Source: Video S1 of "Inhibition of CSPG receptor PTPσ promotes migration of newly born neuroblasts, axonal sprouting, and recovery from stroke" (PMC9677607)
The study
The authors ask what PTPσ, a receptor for chondroitin sulfate proteoglycans (CSPGs, extracellular matrix molecules), does in adult mouse neural stem cells and after stroke in mice. They use ISP, a membrane-permeable peptide that mimics the receptor's regulatory wedge and is designed to interfere with its function.

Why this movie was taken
It is the time lapse of the neurosphere migration assay. Neurospheres grown from the subventricular zone of adult C57BL/6J mice, matched for size, were plated on coated plastic in medium with growth factors. Left panel: "Veh" (control; the methods describe a scrambled peptide as control). Right panel: 2.5 µM ISP. One neurosphere per panel, greyscale widefield transmitted light, no fluorescent marker mentioned. The stated duration is 21 h; no clock is printed and the frame interval is not given. Scale bars 500 µm. The coating is probably poly-L-lysine alone, but whether the CSPG aggrecan was added is not stated for this movie.

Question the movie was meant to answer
How do the neurosphere and the cells around it behave over time in each condition, and is there any difference between the two?

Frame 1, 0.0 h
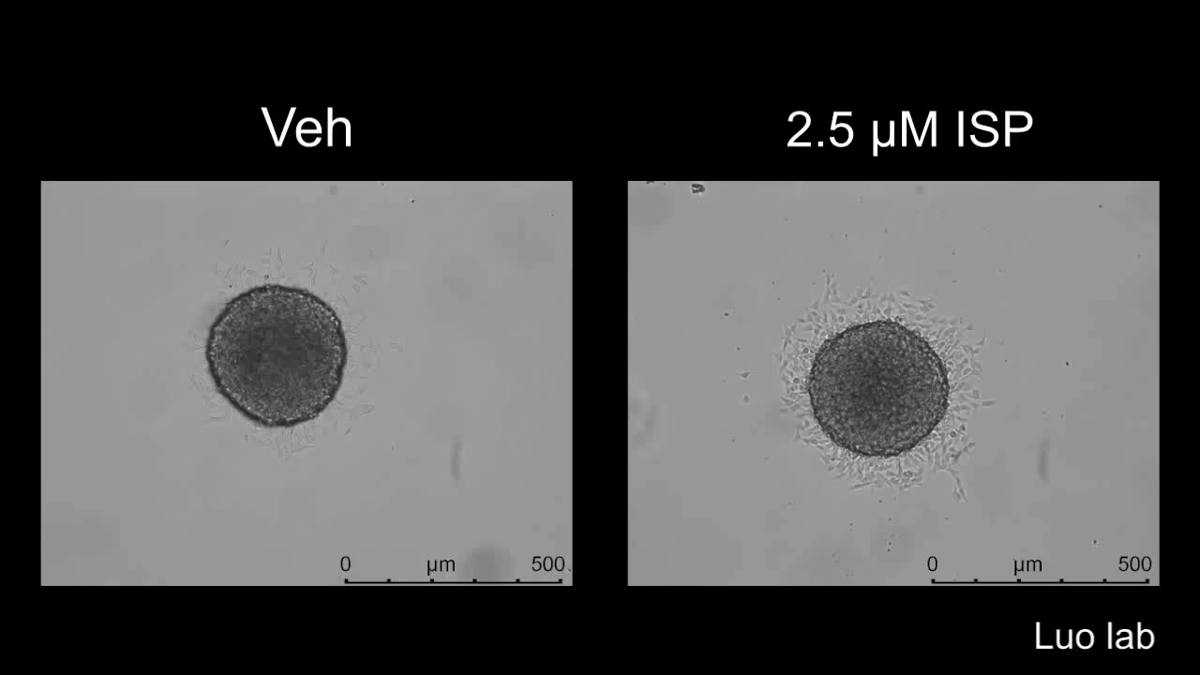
Each neurosphere is a ball of adult subventricular zone stem cells and progenitors, held together by cell-cell adhesion and self-made matrix and kept proliferative by growth factors. On an adhesive coating, cells at the base can grip the substrate, polarise, extend leading processes and crawl outward, so the spread reflects a balance between cohesion in the sphere, traction on the plate and supply of new cells. PTPσ is a transmembrane tyrosine phosphatase; in injured axons, CSPG binding to it restrains growth, and ISP relieves that restraint. Here the test is whether ISP changes how progenitors leave. Even without added aggrecan, self-made CSPGs could probably engage the receptor: embryonic rat neural precursors carry CSPGs, and digesting these alters their migration (PMC2773784).

Both spheres are compact, about 320 µm across and too thick to transmit much light at the centre, so a difference in sphere size is unlikely to explain what follows. Emigration has already begun in both. The control has a sparse fringe of thin, faint cells, some hidden by image compression in this first frame. The ISP sphere is ringed by a crowded corona of spindle-shaped and polygonal cells, mostly within about 100 µm of its edge, with a few leaders pointing outward and two cells already free. The ISP fringe reaches only about 20 µm farther, so the head start is mainly in cell number. It could reflect earlier ISP exposure, earlier attachment or sphere-to-sphere variation; one frame cannot say.

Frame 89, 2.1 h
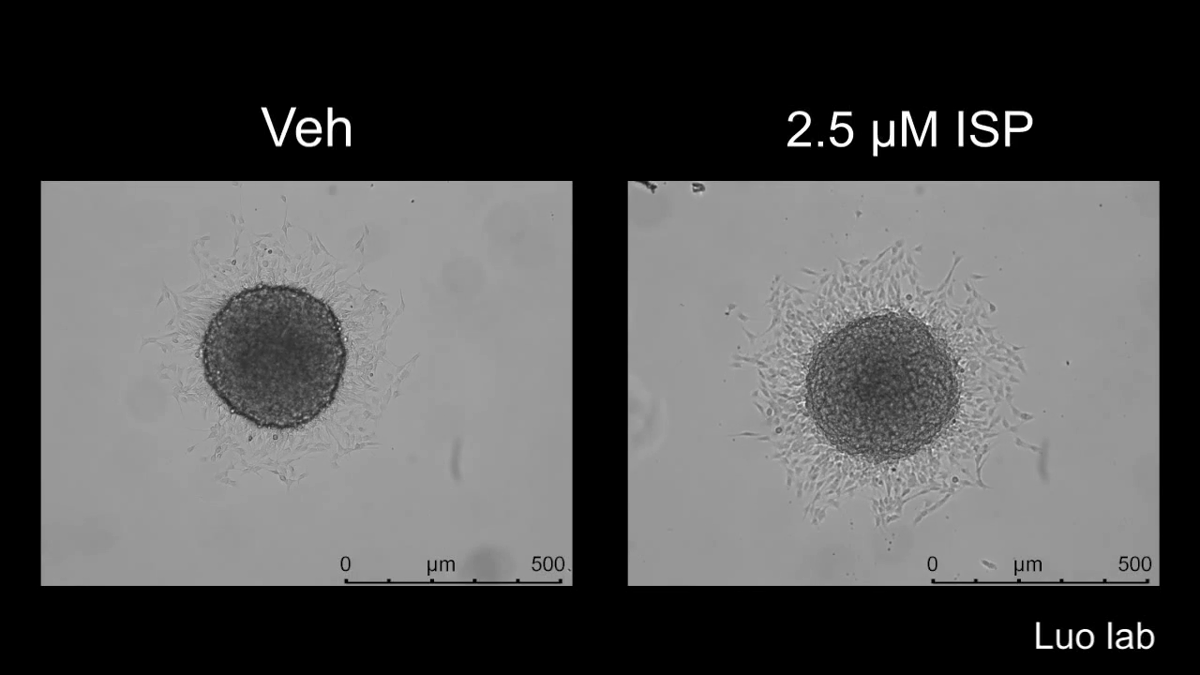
Both spheres are releasing cells onto the plate, but the ISP sphere is giving up more cells and starting to lose its shape. The ISP front advanced about 100 µm in 2.1 h and the control front about 70 µm, so ISP leads here in reach as well as in the number of cells leaving. The control's fringe has thickened into thin, scattered cells, while the ISP corona has filled in behind its front with closely packed ones. One ISP cell broke away from the tip of a strand at about 0.7 h and crawled some 120 µm in the next 1.5 h, roughly 80 µm/h, well ahead of the sheet. Single cells can therefore move faster than the front, which probably also depends on neighbours and on supply from behind.

The ISP sphere widened from about 325 to 360 µm and individual cells became visible at its softening edge, which suggests that its margin is flattening as basal cells pull outward. The control widened only slightly and keeps its dark rim. Two hours is too short for division to explain much of this. ISP may be weakening a PTPσ brake on adhesion or exit, but an earlier start would look similar.

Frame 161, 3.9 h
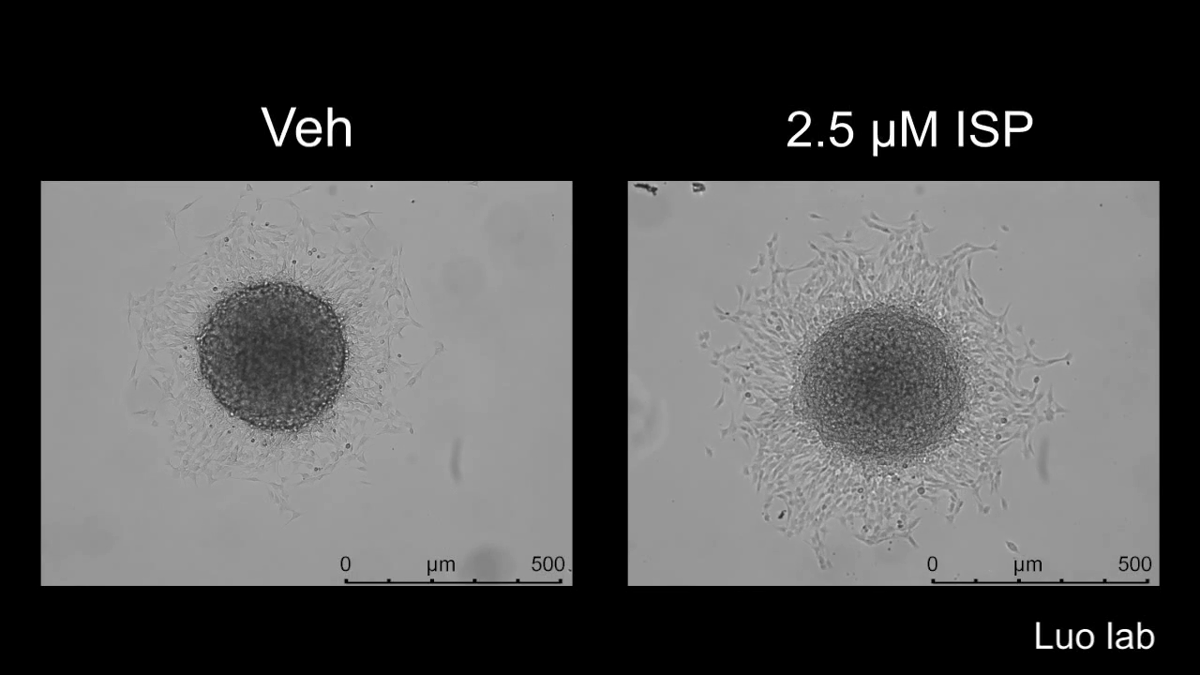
The ISP sphere is slumping onto the plate as it feeds a widening sheet of migrating cells, and the control is beginning to loosen too. The ISP sphere broadened steadily from about 360 to 400 µm while its edge blurred into the corona, as expected if basal cells pull outward and cells above settle into the space. Its darker centre shows that the core is still several cells thick.

Behind the front, ISP cells have become longer and point radially in crowded streams, probably steered by neighbours and by pressure from new arrivals. Some leading cells stay joined in branching strands. At least two ISP cells in the outgrowth rounded up and split into a pair that then spread, the form expected of mitosis, so migrating cells are still cycling and add to the sheet themselves.

Control cells remain thinner and sparser, but the sphere widened from about 340 to 355 µm and its smooth dark rim became thinner and beaded. Both fronts moved by broadly similar amounts, mostly 40–75 µm. ISP therefore appears to favour exit and spreading more than crawling speed in this interval, although the control's late softening also fits a simple delay.

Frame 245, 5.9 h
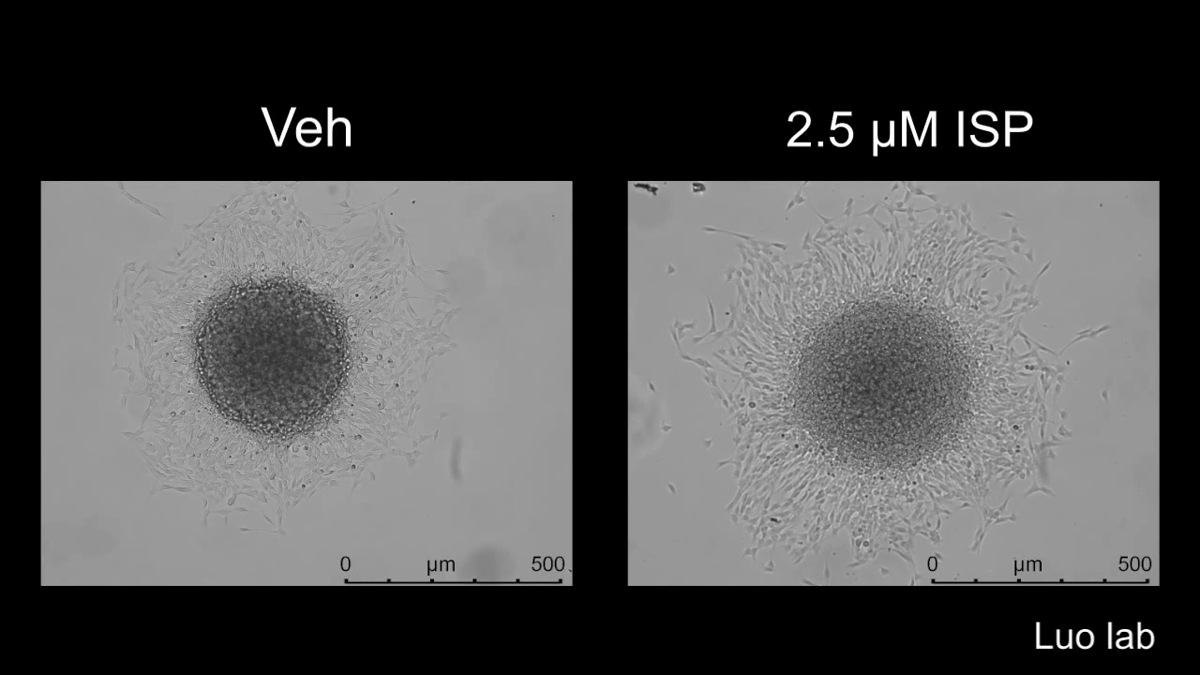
The ISP sphere keeps feeding cells into the sheet while its own spreading slows: it widened from about 400 to 425 µm, roughly 14 µm/h against 19 µm/h before. Its blurred margin now merges into the radial streams, where cells have become longer and more parallel. Leaving cells probably align with neighbours already under traction.

Several ISP leaders have separated from the front as long bipolar cells or small groups, so cell-cell contacts there are probably transient. The body of each sheet advanced by similar amounts, mostly 25–40 µm, and the leaders on the freest flank gained up to about 75 µm in both, so ISP does not make the front clearly faster here.

The control's outgrowth is denser and wider, with one elongated cell well ahead, and its sphere reached about 365 µm with a rougher, still dark rim. It is following a similar course with less outflow, so delayed attachment remains possible alongside a PTPσ effect.

Cells are dividing in both outgrowths, including at the fronts: single cells round up, stay round for about 20–60 min, then split into two daughters that spread. Proliferation therefore adds to cell supply in both conditions.

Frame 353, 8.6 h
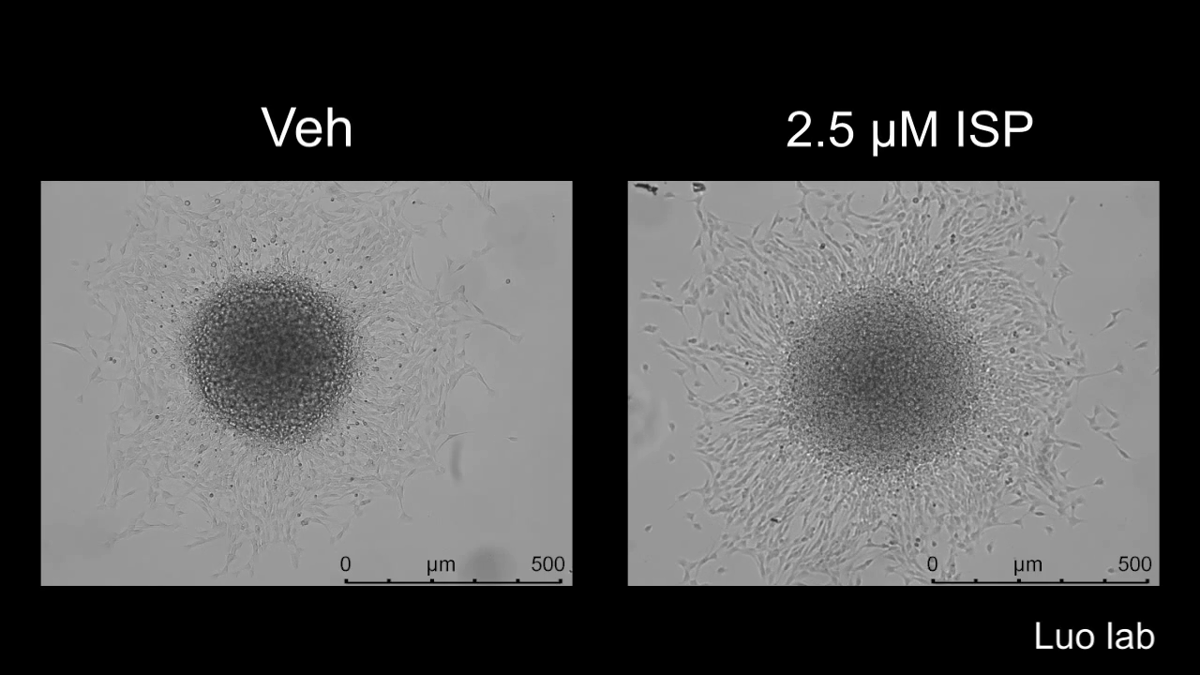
Both spheres are now spreading onto the plate while feeding cells into their outgrowths, and the control is catching up in pace though not in area. Its sphere widened from about 365 to 385 µm, and its smooth dark rim is giving way to visible individual cells, probably as basal cells pull outward. The ISP sphere widened from about 425 to roughly 445 µm, with a margin too blurred to place exactly, so its flattening continues.

In the ISP sheet, followers fill gaps behind the leaders and form dense, nearly parallel streams. Some cells beyond the front are now isolated, several of them triangular with short processes, suggesting they are probing new directions without neighbours to align them.

The main fronts gained similar distances, about 65–75 µm in ISP and 70–105 µm in the control, although ISP cells leaving the field limit the comparison. Cells now occupy about 85% of the visible plate around the ISP mound and 70% around the control. Control cells continue to round up and split in two, so its sheet grows by division as well as exit. Greater coverage remains the clearer difference; a head start still cannot be excluded.

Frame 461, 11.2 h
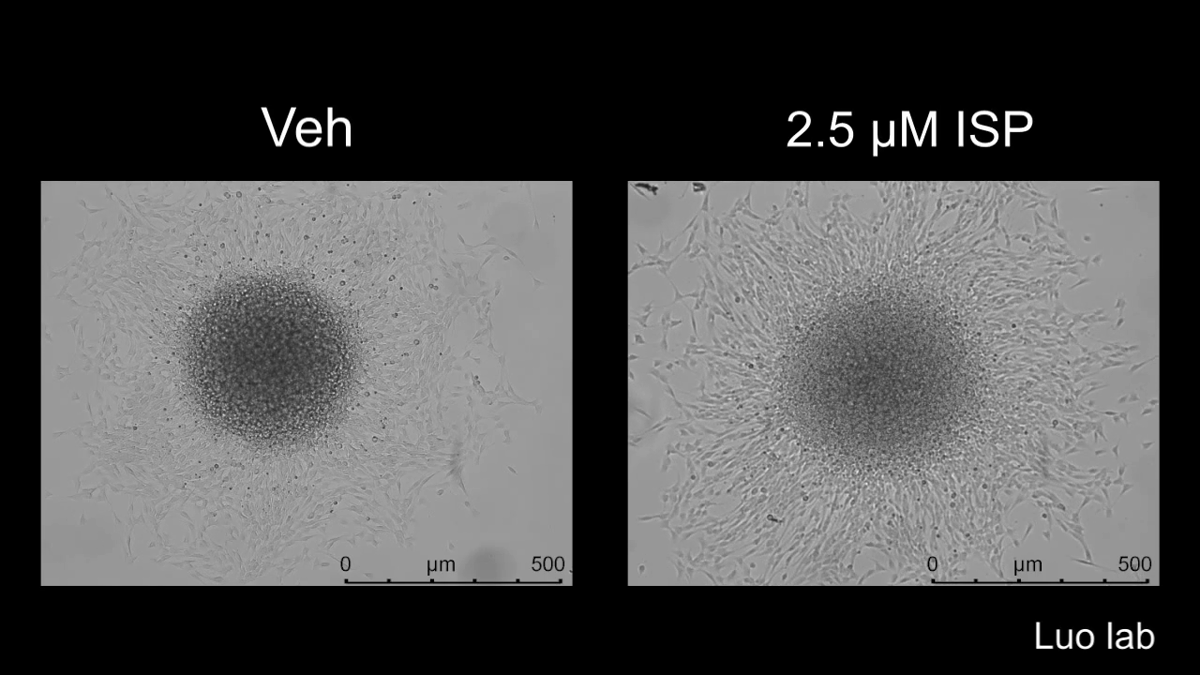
Both spheres are still exporting cells, but their own spreading has slowed, so most of the change is now in the outgrowths. The control widened to about 400 µm; the ISP sphere reached about 455 µm, with a blurred edge. Its paler body suggests a thinner mound, whereas the control's dark centre indicates a thicker one.

In the ISP outgrowth, long radial streams persist near the sphere but break up farther out into separate spindle-shaped and triangular cells, many nearing the field edge. Cells probably lose mutual guidance as density falls. Control cells form a nearly continuous layer that is radial close to the sphere but loses that order beyond about 100 µm, and leaders on the free flank gained up to about 90 µm. In both conditions, cells at the sheet edge round up, split and send out two spreading daughters.

The control mound is only about as wide as the ISP mound was at 4–6 h, yet its outgrowth already covers about 80% of the visible plate, against 55–70% around the ISP mound then. The control has therefore released many cells while slumping less. A uniform delay would not separate these two, which favours a difference in mound cohesion or adhesion, though sphere-to-sphere variation remains possible.

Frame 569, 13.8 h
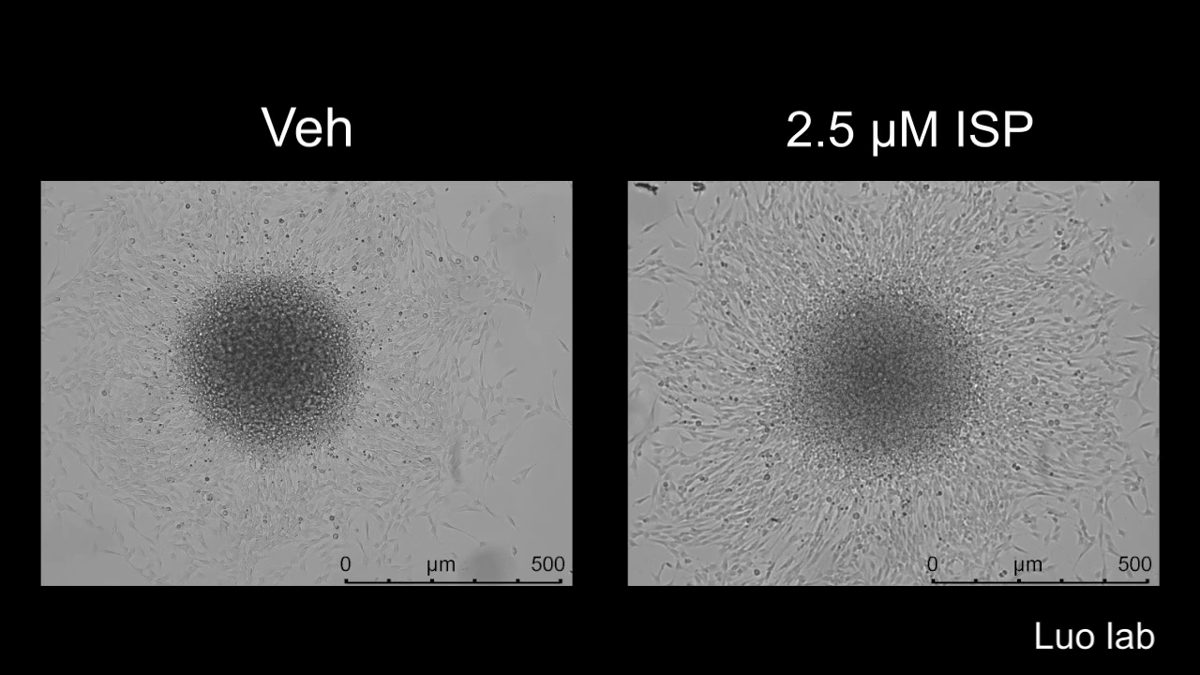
Both spheres keep supplying cells, but with little further slumping: the control widened only slightly, to about 410 µm, and the ISP sphere stayed near 450 µm within the uncertainty of its margin. Cells still inside are probably held by neighbours and have little direct access to the plate, so exit continues mainly at the base and rim.

The ISP outgrowth is filling in. Followers thicken the radial streams and occupy gaps between them, while separated leaders reach the field edge, so its full reach can no longer be measured. The control layer also reaches the edge on its closer flank and sends more single cells into the free space opposite, yet it remains fainter and less ordered away from the mound.

Rounded cells are becoming more numerous over both outgrowths, and they appear to be of two kinds. Larger, ring-like ones last under an hour and split into two spreading daughters, as mitotic cells do. Small, dense ones stay compact for hours without dividing and rose by about half in both conditions; they are probably dead or shed cells carried on the sheet, but no marker confirms this. Division adds to both outgrowths, so ISP's advantage need not come from exit alone.

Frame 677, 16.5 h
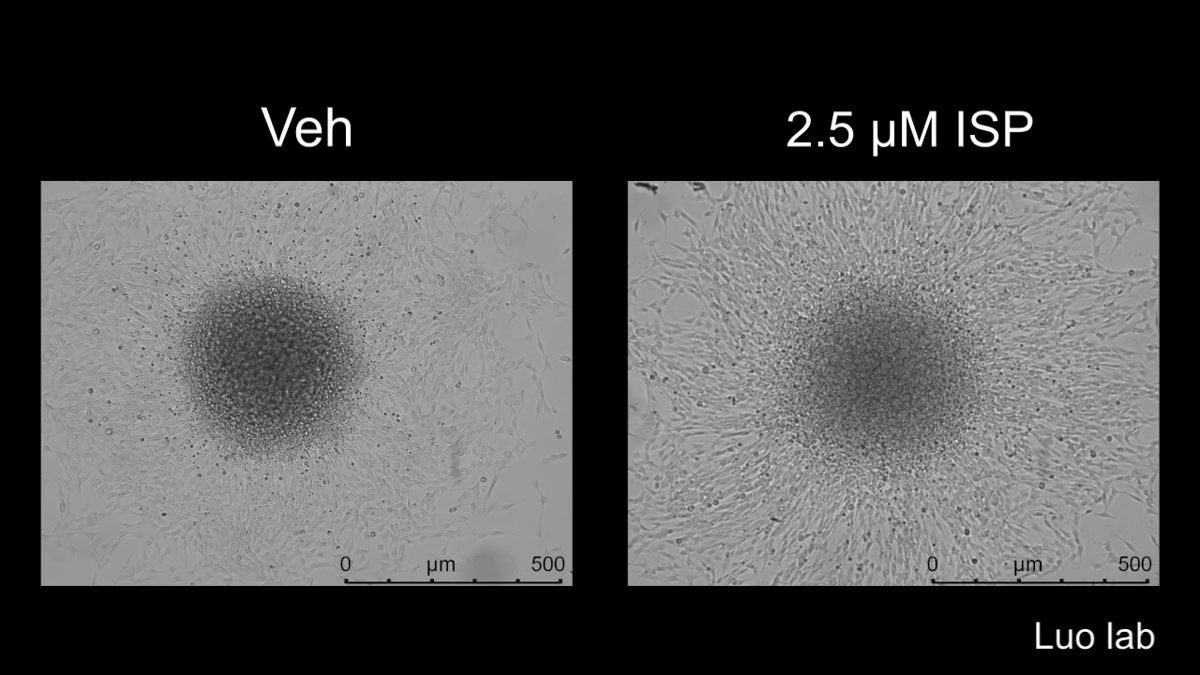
Both spheres have stopped spreading, yet cells keep advancing over the plate, so migration now continues without further change in sphere width. The control stays near 410–420 µm and the ISP sphere near 450 µm, within the uncertainty of their edges. Cells remaining in each mound are probably still held by their neighbours, while those already on the plate move and divide: rounded cells split into pairs in both outgrowths during this interval.

The ISP streams have closed much of the space between them and extend out of the field on most sides, leaving mainly peripheral gaps. Control cells have also moved into the free flank, where a loosely ordered mesh now approaches the edge. Front distance therefore no longer separates the conditions well; the ISP outgrowth's tighter radial order and paler, probably thinner mound still do. The control cells' faintness could partly reflect focus or flatter cells, so their density may be underestimated.

Small, dense rounded cells that do not divide increased again by about a third in both, so shedding or death, if that is what they report, continues at a similar relative pace with and without ISP.

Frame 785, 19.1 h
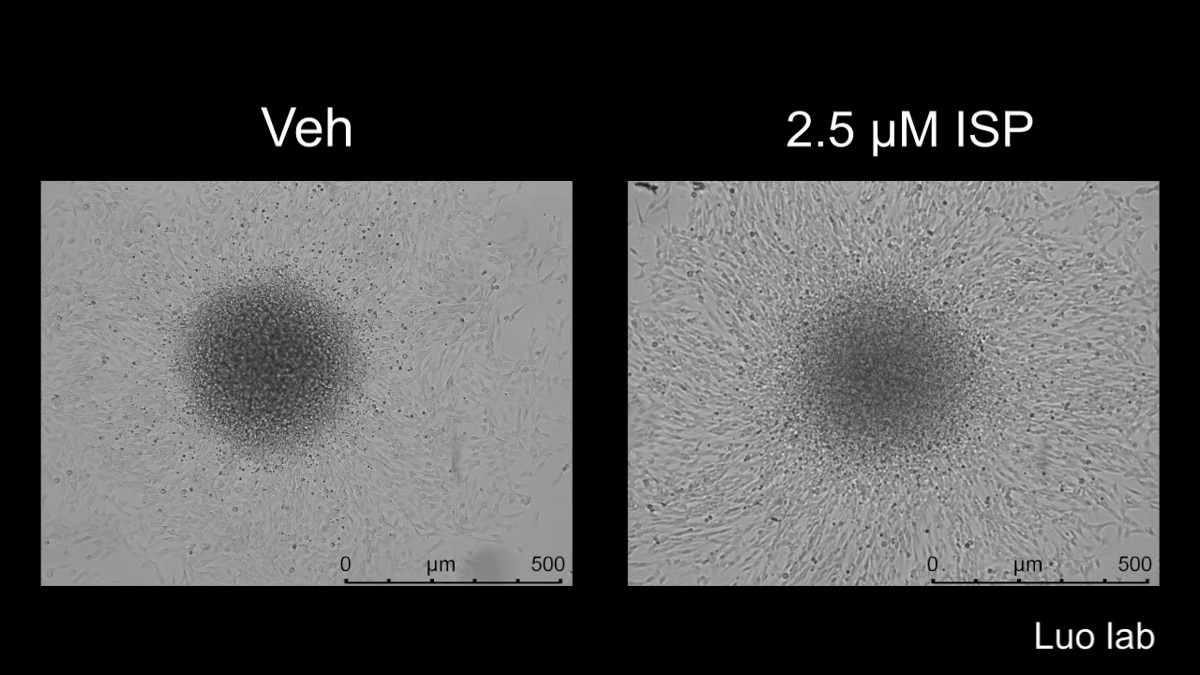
Both outgrowths are now filling in rather than reaching outward, with cells occupying the remaining open plate while the mounds change little. ISP cells have moved into most of the peripheral gaps, leaving small openings near the field's corners, and their long spindle shapes stay radially aligned almost to the edge. Such order in a crowded sheet probably reflects neighbours guiding one another, with continued outflow and division closing the spaces.

The ISP mound is pale and about 445 µm wide, perhaps slightly narrower than before, as if its thin skirt were draining into the sheet. The control stays at about 420 µm and its centre remains darker, so many cells are probably still stacked there. Its mesh thickens on the once-free flank but stays patchy and less aligned, and cells there still round up and split in two.

Small dense rounded cells became more numerous around the control mound, by about 30%, and slightly more numerous in the ISP outgrowth. Unlike the dividing cells they stay compact, so they are probably shed or dying. The persistent difference in outgrowth order and mound thickness argues further against delay alone, but one sphere per condition cannot establish the cause.

